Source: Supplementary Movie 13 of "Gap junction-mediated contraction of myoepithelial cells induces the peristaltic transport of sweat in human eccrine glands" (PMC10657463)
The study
The authors isolate eccrine glands from fresh human postoperative skin, stain them live and film them ex vivo in 3D, to ask how the coiled portion behaves under drugs that mimic or block the nerve signal for sweating.

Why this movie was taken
It follows the spaces inside the ducts. The membrane dye CellMask Deep Red (grey) outlines the cells; lumens were extracted in Imaris as regions without dye and pseudocoloured: green, secretory duct; cyan and magenta, two different parts of the excretory duct (the paper is inconsistent about which is ED1 and which ED2). Left: lumens with the stained tissue; right: lumens only. Excretory duct cells appear as a latticework. The cholinergic agonist pilocarpine (10 mM) is added at time 0. Confocal Z-stacks (2 µm steps) every 40 s. The clock appears to be min:s, with negative times in seconds (first frame -480 s, last 37:20). Grid spacing is not stated.

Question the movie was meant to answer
Does the lumen volume of each coloured duct part change after pilocarpine, and if so when and in what way?

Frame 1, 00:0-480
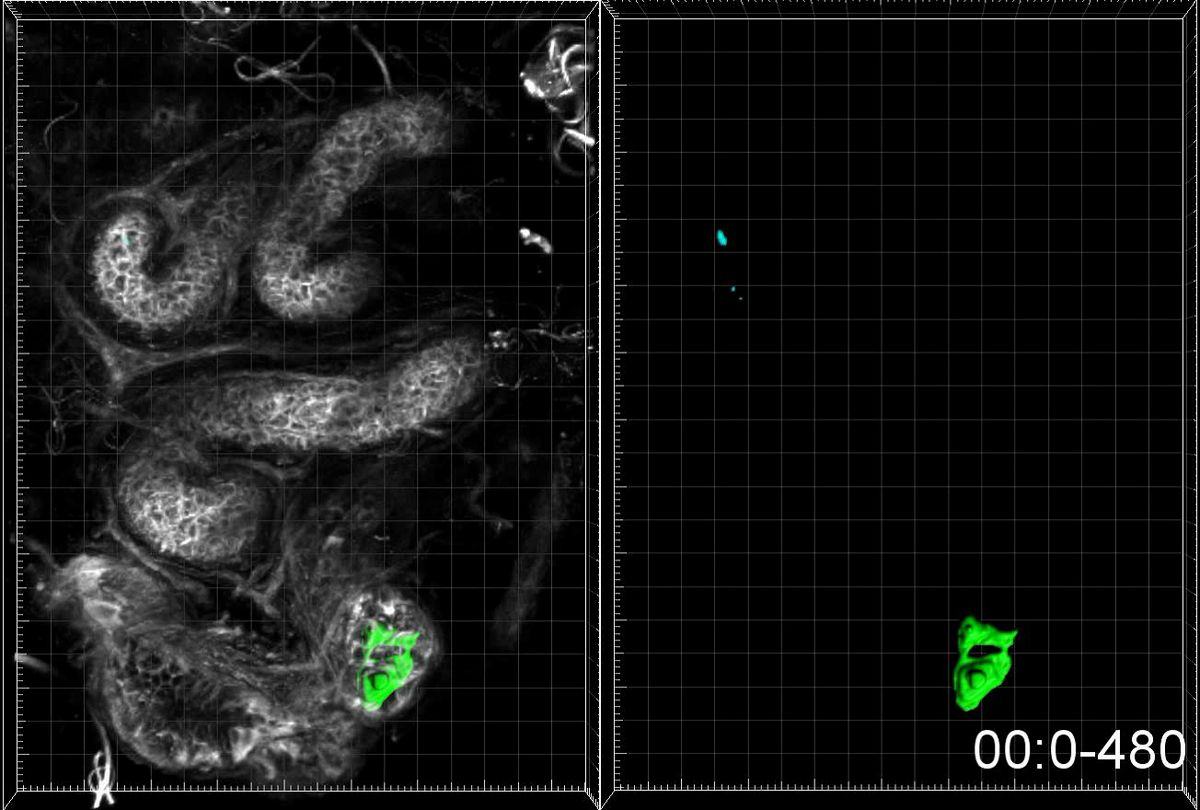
Human sweat glands make sweat in two stages, and this coil contains the tubes for both. In the secretory duct, known physiology has acetylcholine acting on M3 muscarinic receptors to raise calcium in the clear cells. Chloride then moves into the lumen, with sodium and water following, while contractile myoepithelial cells wrap the tube from outside. The excretory duct, a layered epithelium, carries this fluid onward and reclaims salt through ENaC and CFTR with little water following. Pilocarpine mimics the nerve signal, so lumen volume will show where fluid accumulates or drains, or where the wall squeezes.

Eight minutes before the drug, the gland is at rest. The secretory duct already holds an open, irregular lumen, folded around a gap where cells probably bulge inward. The excretory ducts, recognisable by their CellMask-outlined latticework of tightly packed cells, are almost closed: one curled segment has only a small sliver of lumen and a few specks, and the other excretory part has no detectable lumen. These fragments probably belong to one continuous, collapsed channel, since a slit too narrow to resolve between stained membranes would be missed. With no nerve input, little fluid is probably flowing to hold the duct open.

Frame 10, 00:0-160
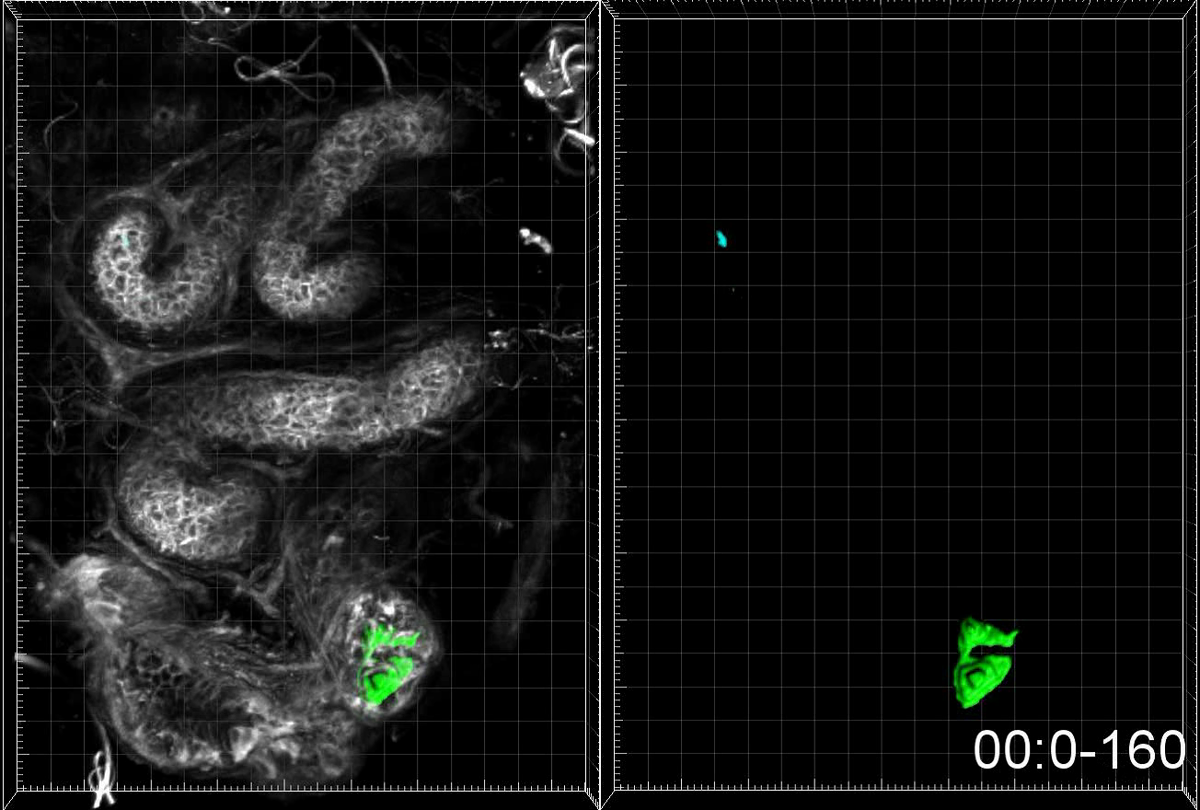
The unstimulated gland is close to steady, with a slight loss of resolvable lumen before any drug arrives. In the secretory duct, the thin channel along one side of the central gap narrows over the first few minutes, then disappears by about -240 s and stays closed. The gap becomes a cleft open to that side, while the main lumen keeps nearly the same outline. The bordering cells have probably come into contact there as a little fluid drained or was absorbed. Slow dye build-up in the membranes could also mask so narrow a space.

The excretory specks flicker near the detection limit and only the small sliver persists, which fits a nearly collapsed channel; the other excretory part still has no detectable lumen. The CellMask-outlined ducts neither move nor change calibre, so there is no sign of the wall squeezing. Any drug response must therefore exceed this small downward drift in the secretory lumen.

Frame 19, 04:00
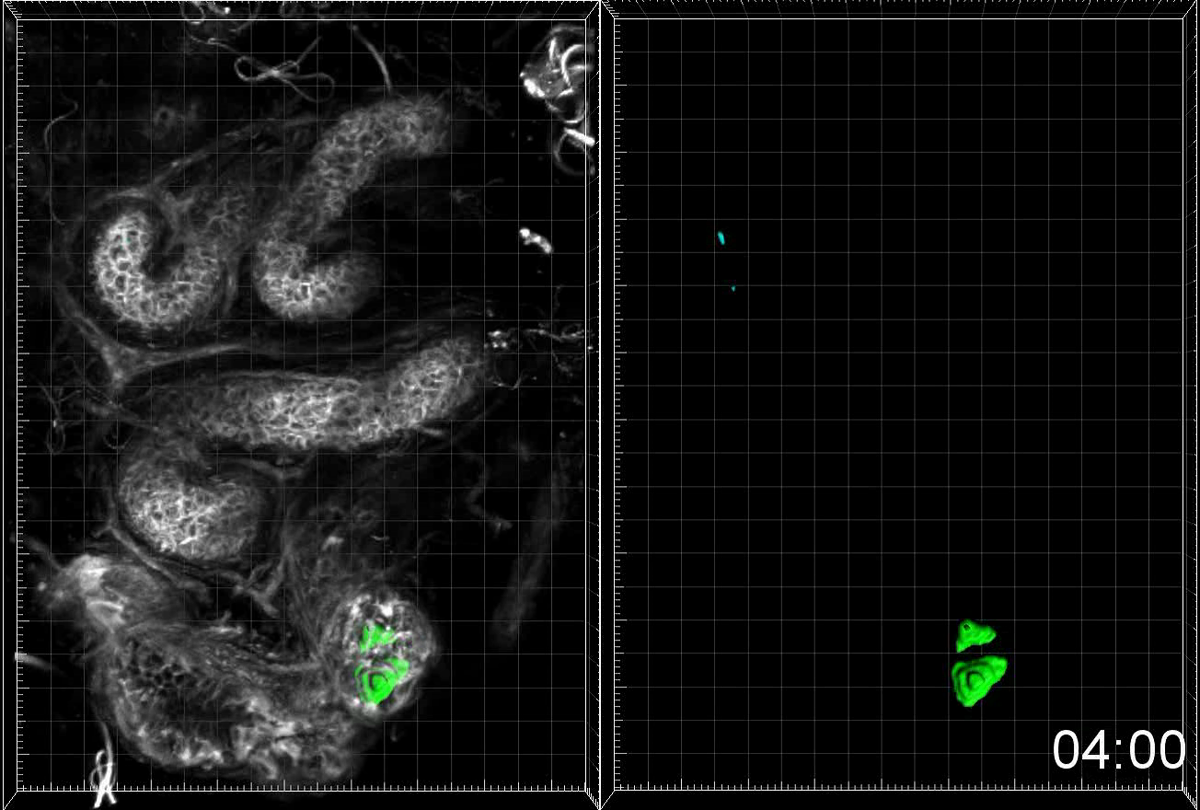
Within four minutes of pilocarpine, the secretory lumen narrows beyond its resting variation and the secretory tubules begin to move, while the excretory ducts stay still. Before the drug the lumen's projected area stayed within about 4% of its mean; the side channel had reopened by -80 s and was thinly open at time 0. By 1:20 that channel is closed and the opposite one thinned, by 2:40 the lumen is two pockets, and by 4:00 its area is about 22% below rest, mostly through loss from the smaller pocket.

From 1:20 the tubule with the marked lumen and a neighbouring, probably secretory, bend shift toward each other, by about 3% of a tubule width, after almost no motion at rest. Myoepithelial cells run lengthwise along secretory tubules [PMC5479532], so their shortening would probably draw the tubules together and press inner cells into contact, pushing fluid onward. The tube's own calibre is unchanged, so a circular squeeze is not seen, and drainage could contribute. Secretion may have begun, but outflow would then exceed it.

The excretory sliver only flickers and the other excretory part remains undetectable.

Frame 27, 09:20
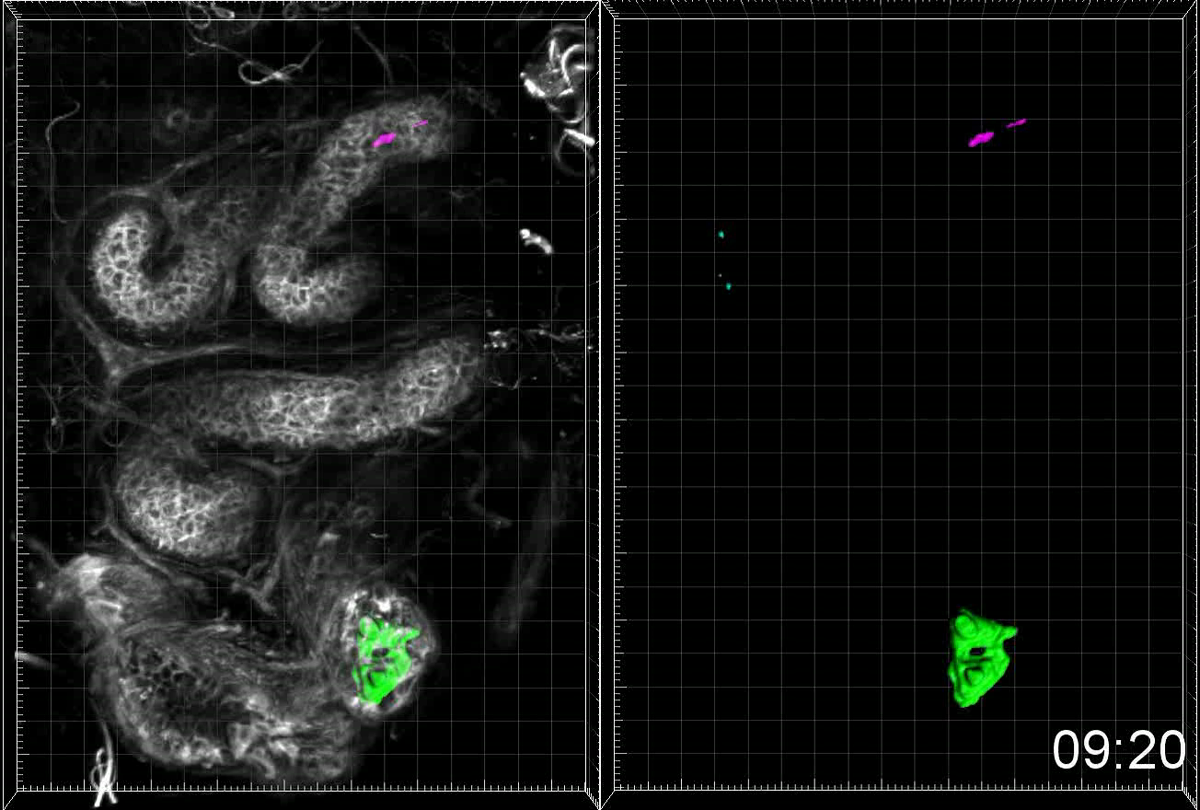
The secretory duct now refills past its resting size and distends, and a previously closed excretory segment begins to open. The smaller secretory pocket widens by 5:20, rejoins the larger on one side by 6:40 and on the other by 8:00, and by 9:20 the lumen's projected area is about 23% above its resting mean, larger than at any time before the drug. The tubule's outer wall spreads with it, by about 3%, so the extra fluid stretches the wall. Secretion, probably driven by chloride from the clear cells, now seems to exceed outflow and to have overcome the earlier narrowing. Myoepithelial cells are thought to brace the tubule against this pressure [PMC7125257].

From 6:40 the excretory ducts also shift, parts of the coil moving in different directions by several percent of a duct's width. That is deformation and not a drifting sample; contraction, swelling, or both could drive it.

The excretory part that had no detectable lumen shows a small one by 8:00, which lengthens and gains a second sliver in line by 9:20. Arriving fluid is probably prising open a collapsed channel, although local secretion or wall relaxation is possible. The other excretory part still holds only specks, so opening is not uniform.

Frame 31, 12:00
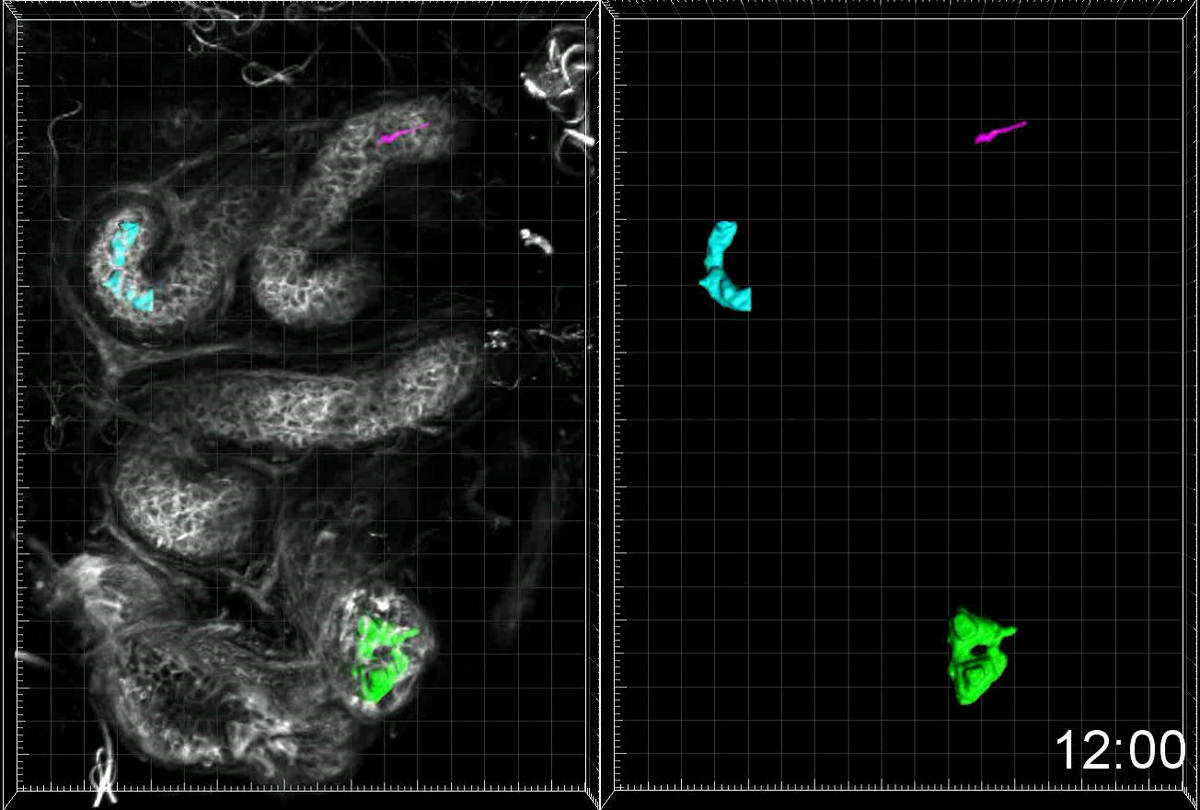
The curled excretory segment now opens along its length, just as the swollen secretory lumen begins to shrink. Between 9:20 and 10:40 its scattered specks give way to one continuous curved lumen, which gains a further 17% or so in projected area by 12:00. The specks lay along this same curve, supporting the earlier guess that they marked a single collapsed channel. Fluid from the secretory coil has probably raised the pressure enough to part the inner cells. Reduced absorption or local secretion could add to this, and the detection threshold may make the opening look more abrupt than it was. The duct itself widens by roughly 3% as the lumen appears, so its wall stretches slightly, and its inner cells may also deform to make room. The lumen's straight-cut end suggests it continues beyond the analysed region.

In the other excretory part, the two slivers join into one thin thread by 12:00, gaining continuity but not width.

The secretory lumen has lost about 6% since 9:20 but is still some 15% larger than at rest, and its tubule remains distended. That order, secretory filling and then duct opening, fits fluid passing downstream without proving it.

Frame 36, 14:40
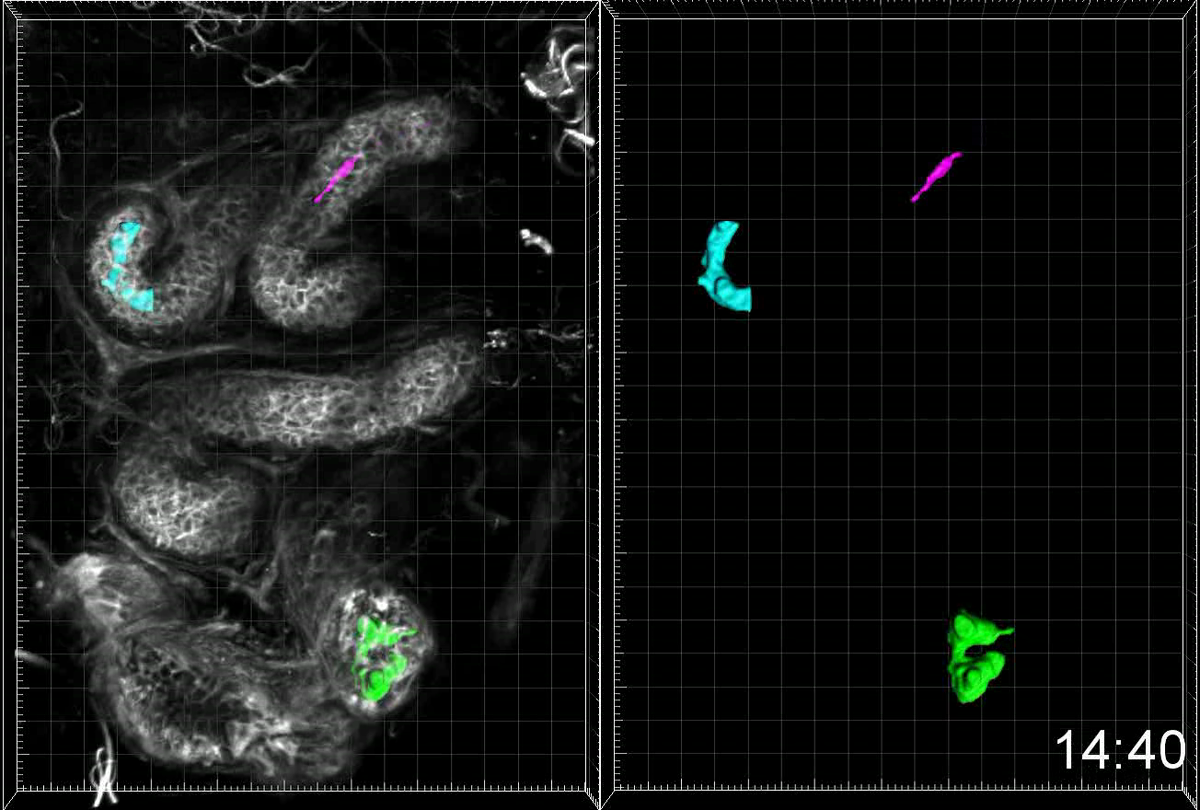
The secretory lumen now gives up the excess fluid it had gained, while the two excretory parts behave differently: the curled segment stays open and the other opens only piecemeal. The curled lumen has persisted as one continuous channel since 10:40 and is about 7% larger than at 12:00, its fullest so far. Fluid delivery and pressure there probably exceed what the duct absorbs or lets drain.

In the other part, the thin thread is lost by 13:20, leaving only faint specks. By 14:40 a slightly thicker lumen lies farther along the same duct, nearer its bend. A small pocket of fluid may have shifted through a mostly collapsed channel, or one stretch closed as another opened. With the lumen this close to the detection limit, neither can be proven, nor can flow direction. The continuity gained by 12:00 was therefore temporary.

In the secretory duct, one side channel closes by 13:20 and the lumen loses about 14% of its area, returning to its resting size by 14:40. The tubule's outer wall also begins to draw in from its widest. Outflow probably now exceeds secretion, helped by elastic recoil of the stretched wall or by myoepithelial squeezing; these cannot be told apart here.

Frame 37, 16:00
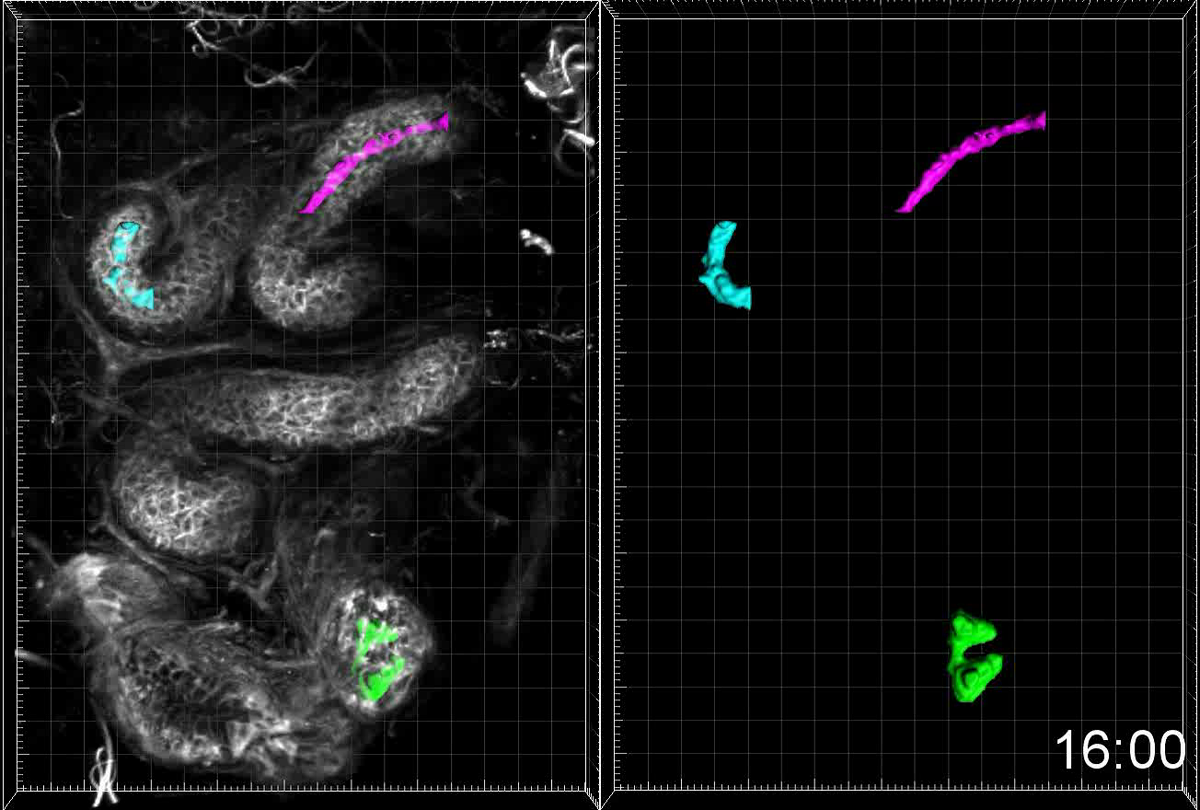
The second excretory part now opens along its whole analysed length, about five minutes after the curled segment did, and the other two lumens shrink in the same step. At 14:40 it held only a short sliver; by 16:00 one continuous lumen follows the duct's curve and is wider than the earlier thread. Both ends are cut straight, so the channel probably continues past the analysed region. The earlier slivers lay along this path, so they were probably brief partial openings of the same collapsed channel. Fluid pressure has probably passed the point where touching inner cells part together, which would explain a sudden opening after minutes of stuttering. Reduced absorption or local secretion could contribute.

The duct's outer wall widens by about 5% as the lumen appears. For so narrow a lumen that stretch could make most of the room, without the cells having to lose volume.

Over the same 80 seconds the curled lumen loses about 11% of its projected area and the secretory lumen about 12%, including a thin side projection, taking it some 13% below rest. Fluid may have shifted from these parts into the newly opened one, but their connections lie outside the marked lumens, so route and flow direction remain unproven.

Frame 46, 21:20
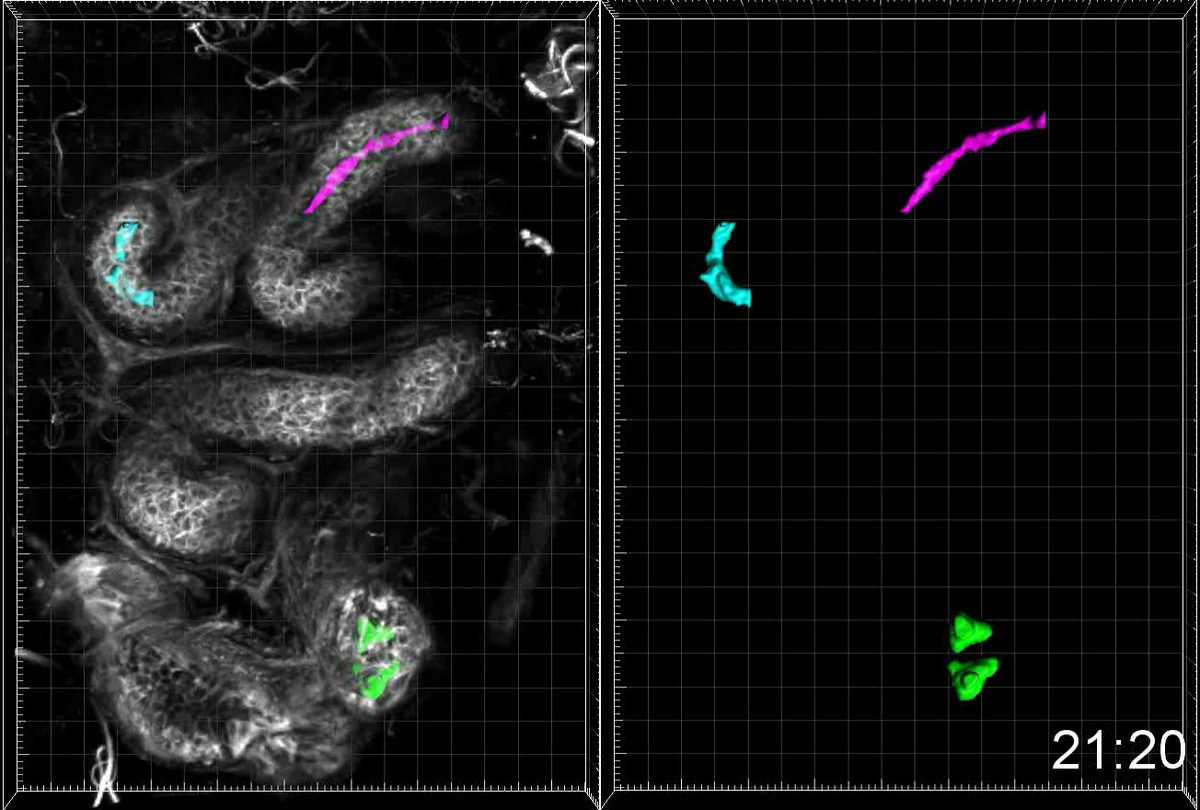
All three lumens now shrink together, though both excretory channels stay open. The second part's continuous channel persists from 16:00 to 21:20, so its opening was lasting, unlike its earlier piecemeal slivers. It nevertheless loses about 16% of its projected area, most visibly near one end, and the curled lumen loses about as much, partly along one arm. Drainage and absorption now probably exceed inflow in both.

The secretory lumen loses about 23% over the same interval and by 21:20 is about one third smaller than at rest, below even its early dip. The last bridge beside the cleft has thinned by 17:20, lasts through 20:00 and is gone by 21:20, leaving two pockets. The lumen split similarly at 2:40 and later rejoined, so this is probably a naturally narrow site where opposing cells touch, and the pockets may still connect outside the resolved space. The loss of area is more than that flicker, since both pockets have slimmed.

The tubule's outer wall falls back nearly to its resting size, so its stretch is largely gone. Outflow exceeding a waning secretion, with recoil or myoepithelial squeezing, could explain this. An emptying secretory lumen beside open ducts fits fluid moving onward, without proving it.

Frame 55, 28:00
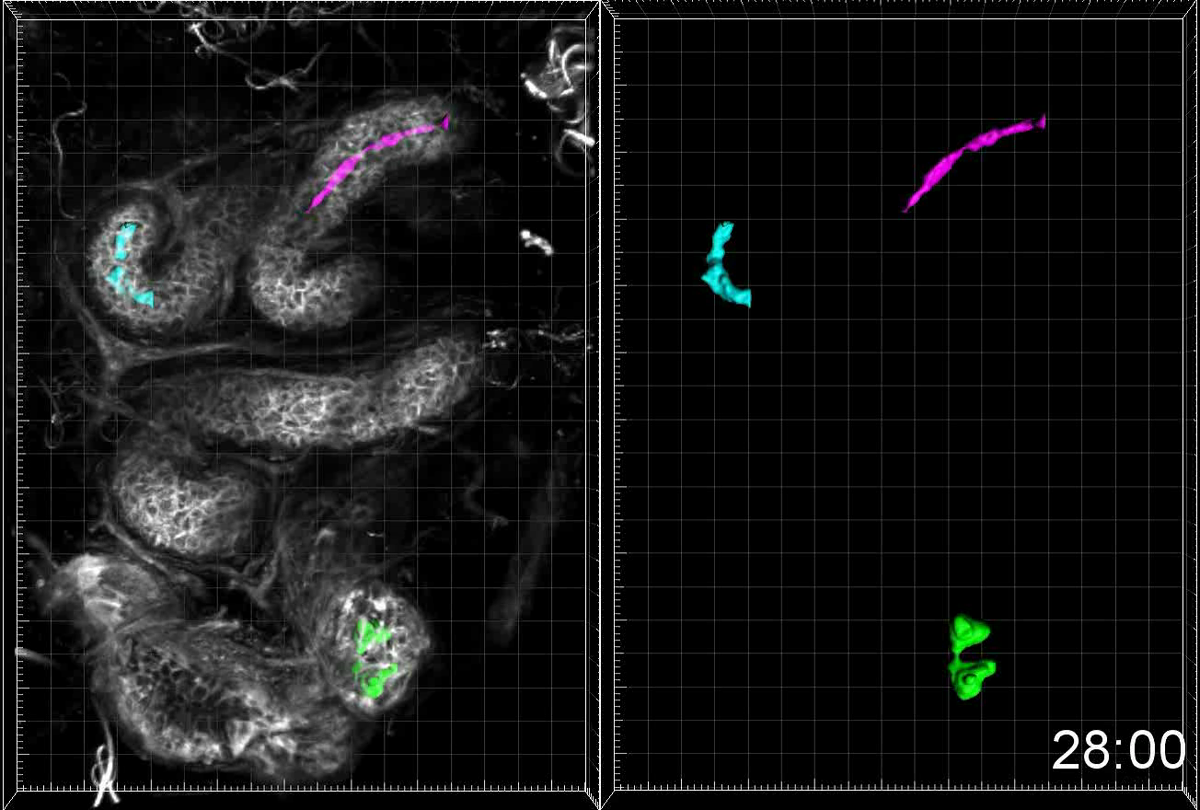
The secretory lumen stops shrinking for now, well below its resting size, while the excretory ducts slowly lose fluid, most clearly in the part that opened second. That lumen is still essentially one channel at 28:00 but has lost about a fifth of its projected area since 21:20, most at a waist partway along and toward one end; its duct narrows slightly with it. The curled segment loses about a tenth, thinning along one arm and at its bend. Drainage and absorption now probably exceed inflow a little, perhaps because secretion is waning under sustained pilocarpine or in tissue without blood supply. The slow thinning contrasts with the abrupt opening and suggests the inner cells settle back gradually as pressure falls. Dye build-up in the membranes could exaggerate so small a loss.

In the secretory duct, the bridge beside the cleft is back by 22:40, lost by 25:20 and thinly open again at 28:00. The bridge therefore flickers, but both pockets barely change and the lumen stays about one third smaller than before the drug. Secretion and outflow are probably close to balance at this lower volume, in a tubule that is no longer distended.

